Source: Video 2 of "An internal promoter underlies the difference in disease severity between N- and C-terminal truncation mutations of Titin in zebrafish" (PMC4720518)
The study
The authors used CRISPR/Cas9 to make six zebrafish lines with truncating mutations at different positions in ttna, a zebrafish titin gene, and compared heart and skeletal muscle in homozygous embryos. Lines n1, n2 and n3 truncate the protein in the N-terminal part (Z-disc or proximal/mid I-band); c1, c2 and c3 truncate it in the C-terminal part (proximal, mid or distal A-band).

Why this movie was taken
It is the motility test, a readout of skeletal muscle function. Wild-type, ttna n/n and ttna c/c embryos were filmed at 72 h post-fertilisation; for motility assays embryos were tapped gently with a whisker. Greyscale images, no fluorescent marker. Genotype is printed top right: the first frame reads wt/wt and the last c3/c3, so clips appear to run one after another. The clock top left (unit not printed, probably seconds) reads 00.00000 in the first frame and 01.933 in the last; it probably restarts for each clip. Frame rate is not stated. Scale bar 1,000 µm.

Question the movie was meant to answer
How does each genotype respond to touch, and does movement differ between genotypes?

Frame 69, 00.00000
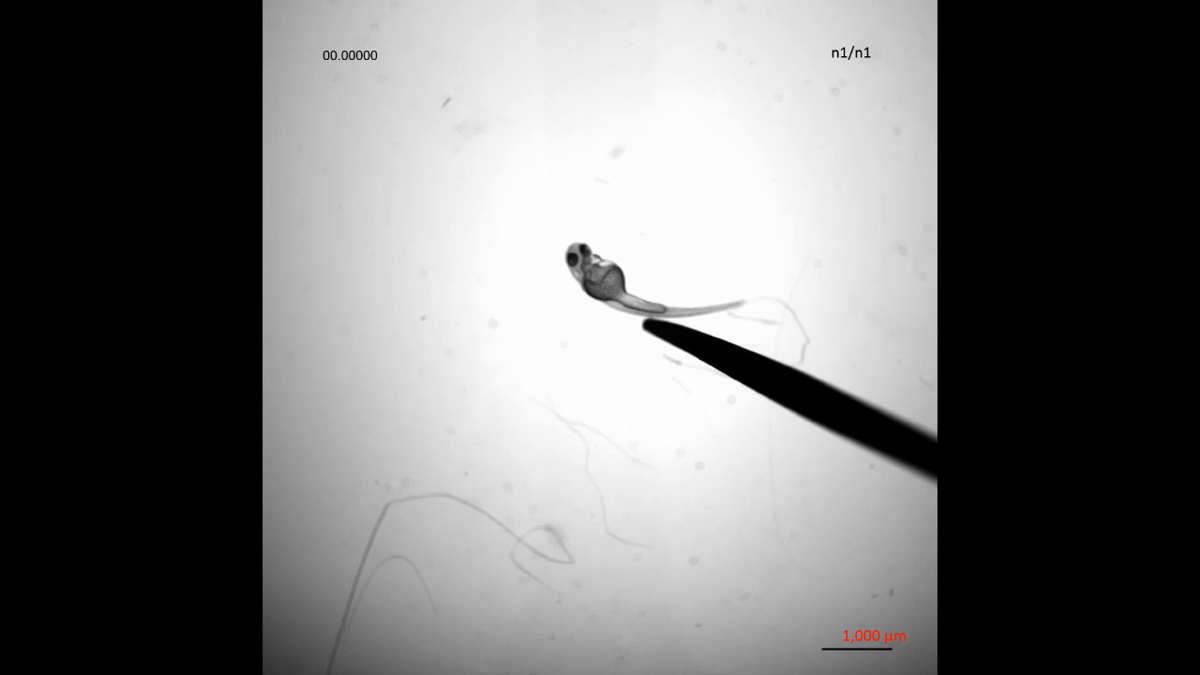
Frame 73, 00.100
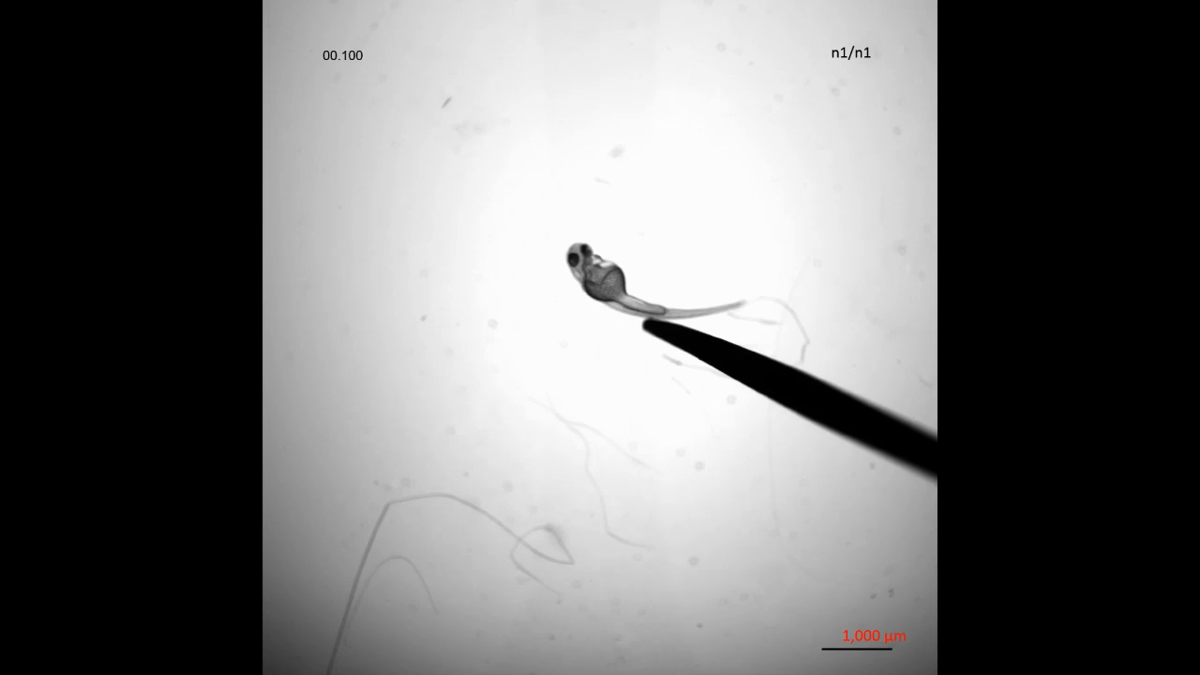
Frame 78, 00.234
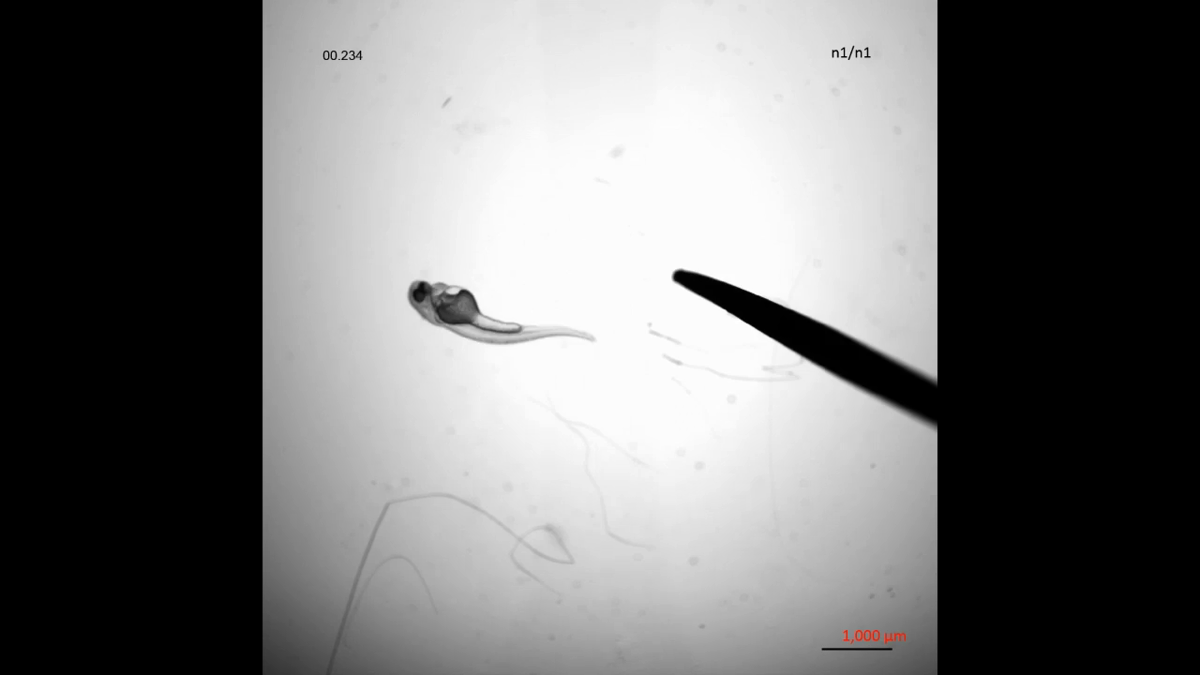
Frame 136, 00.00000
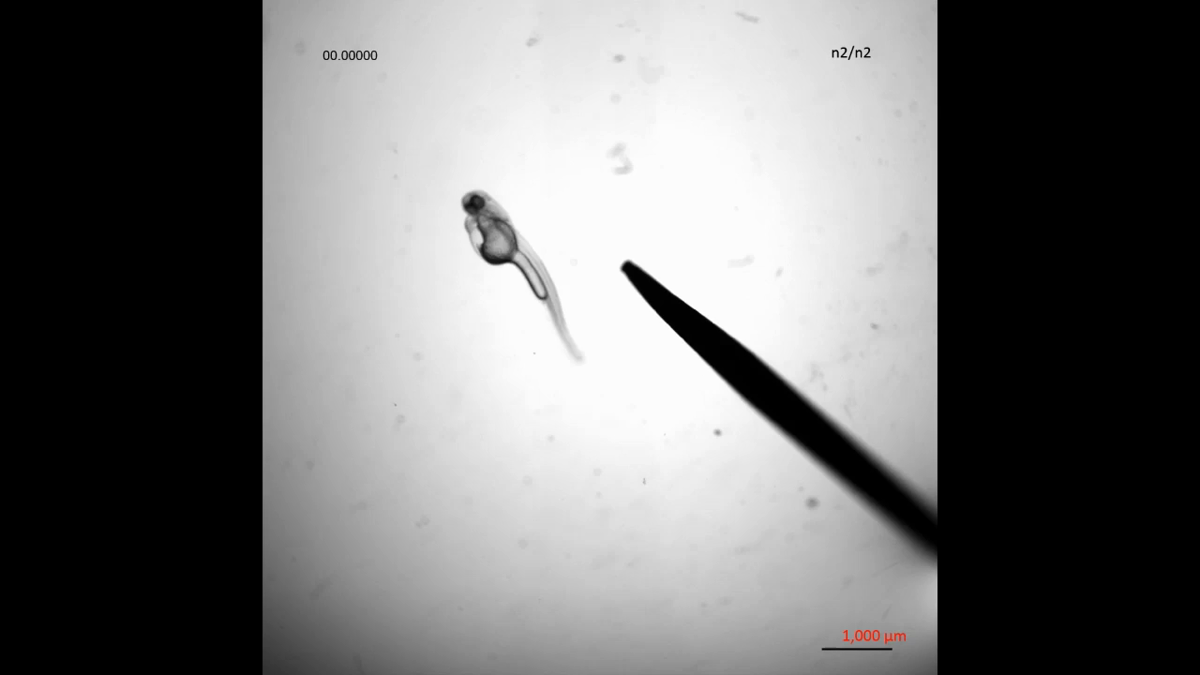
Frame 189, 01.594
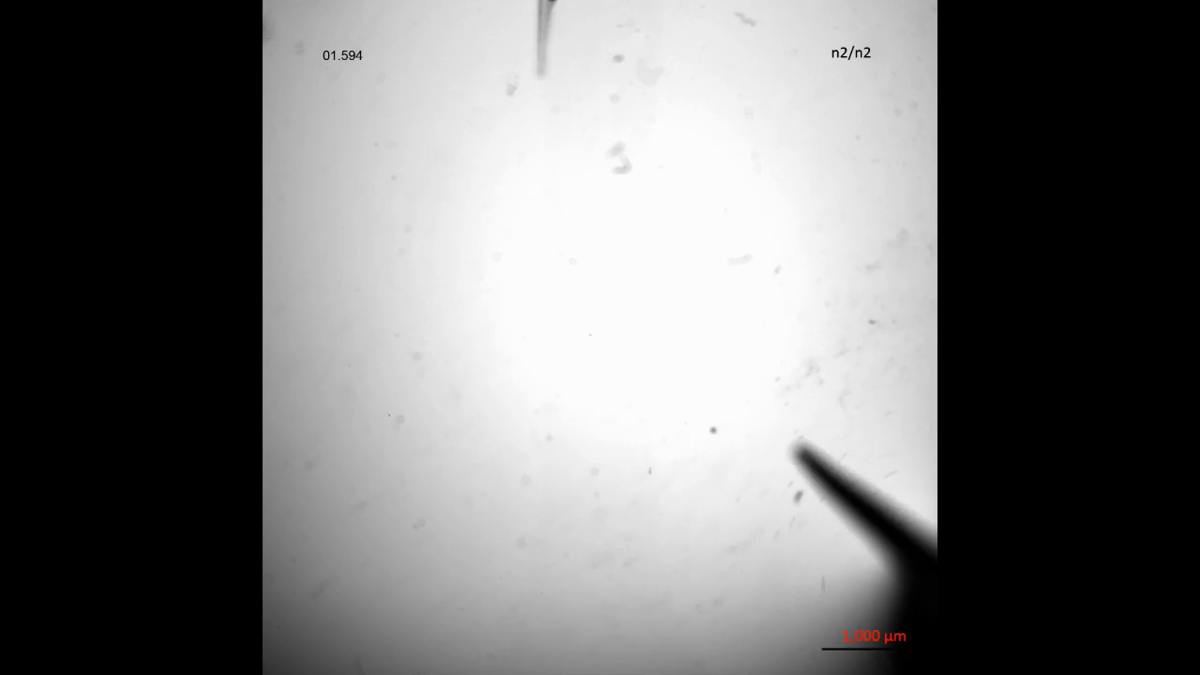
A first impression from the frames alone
Motility changes as a step between n3 and c1, not as a gradient along titin. Frames: all three n embryos move under their own power (n1 at 0.234, n2 by 0.099-0.246, n3 by 0.396), while c1, c2 and c3 only turn with the probe. On a simple dose-by-length view, the shortest predicted products (n1-n3) should give the worst muscle, yet the order is reversed. Inference: trunk muscle uses a titin product that starts between n3 and c1 and that the c mutations also truncate. Other work cited in the notes describes such a product, Cronos (PMC7912658). Full compensation by the paralogue ttnb fits poorly, because it should also help the c embryos. There is one embryo per line.

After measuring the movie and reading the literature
Late titin cuts paralyse fish; early cuts don't
In this movie the three larvae with titin cut near its start swim away and the three with it cut later only get pushed by the probe; this is the source paper's own result, which it explains by a short titin made from a second start site in the gene.

First, what could not be tested: this movie has one larva per line, so it cannot separate a step from a steep gradient, and it says nothing about cause. One independent result also runs against a clean step: in a 2026 study three proximal titin lines only tremble to touch at 3 days.

The observation holds. 3 of 3 larvae with early ttna truncations swim, 0 of 3 with late ones do, and the one wild type swims. Each clip holds 13-14 distinct images, each repeated 4-5 times. Between images n1, n2 and n3 move up to 2.2, 0.9 and 2.2 mm, wild type 3.4 mm (rescaled). n1 keeps moving up to 1.2 mm per image with the probe more than 3 mm away, and n3 makes a deep C-bend. The c larvae shift at most 0.24-0.37 mm, with the probe on the body, then rest at 4-11 um per image, like a resting wild type. So the same measurement finds swimming where it exists.

Three facts weaken the comparison. The c larvae were touched on the head, heart region or yolk, and wt, n1 and n3 further back; the n2 tap is not recorded; and the wild type was also merely pushed at first contact.

Video 3 repeats the contrast within n3, with one larva on each side. The control stays put until frame 78, then leaves. With the internal start blocked, the larva is found in 41 of 41 sampled frames, is pushed at most 85 pixels and ends 1.4 pixels from where it began.

The paper states both observation and explanation. It reports a 'sharp division' citing this movie, ordered versus disordered sarcomeres, and maps the change to exons 115/116, where an internal promoter makes Cronos, strong in trunk and weak in heart. Dominant poisoning was not supported, but ttnb knockdown disorders n1 muscle: ttnb is a partner, and the first reader underrated it. By eye the gel does not cleanly show loss of the Cronos band in c lanes.

Beyond the paper, other distal lines are also paralysed and proximal ones milder, but impaired, and the most distal line differs again. In adult mouse muscle Cronos does not prevent sarcomere breakdown.

Verdict: a real observation and the source's main published finding. Cronos loss, with ttnb as partner, is about 85% likely, inferred from the paper's genetics rather than these pixels. The closest paper is the source itself, and nothing new remains except a difference between two studies in how well early-cut larvae swim, which this movie cannot resolve.

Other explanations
1. Dominant poison effect of the longer c products (6%): ttna knockdown at exon 4 did not rescue c1 muscle (Fig. 3B) and mutant transcript is about 20-25% in most lines, c2 somewhat higher at about 32% by eye (Fig. 2D). Knockdown was about 78%, so not fully excluded.
2. ttnb alone explains n swimming (4%): should also help c. But ttnb does contribute, since its knockdown disorders n1 muscle (Fig. 3A). The first reader's dismissal holds only for ttnb as sole cause.
3. Exon skipping or different transcript decay (1%): targeted exons are constitutive and decay is similar (Fig. 2C-D).
4. Touch site, failing larvae, choice of clips (4%): a real weakness of this movie, untestable with one larva per line, but it does not explain disordered sarcomeres or paralysis in independent distal lines.

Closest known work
PMC4720518 (Zou 2015, source; opened): same movie, same observation, same interpretation. Nothing is left as new.
PMC12854356 (Santiago 2026; opened): six ttn.2 lines; e129 and e201 (distal) paralysed at 3 dpf, e5, e25, e105 (proximal) milder. Differs: proximal larvae only tremble at 3 dpf, and the extreme distal e232 line looks normal early, then loses fast fibres, so severity is not a single step along the protein.
PMC7912658 (2021 review; opened): describes Zou 2015 and Cronos.
PMC7478974 (mouse; opened): Cronos unaltered yet does not prevent adult skeletal sarcomere breakdown when full-length titin is lost; other species and stage.

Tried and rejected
First outlines locked onto vignette or probe for c2, c3 and parts of wt and n2, and in a check for c1 frames 275-304; those values were dropped and c1 redone. A check crashed. Yolk tracking in Video 3 first locked onto the frame corner and was redone in a central crop; the small hits at frames 80-86 of the control (63-618 px area against about 2,200) are probably probe glare. A graded trend within n or within c was not tested: n=1 per line. Ranking n lines by speed was rejected, since 7 images per second miss peak velocity and the n2 tap is off-record.

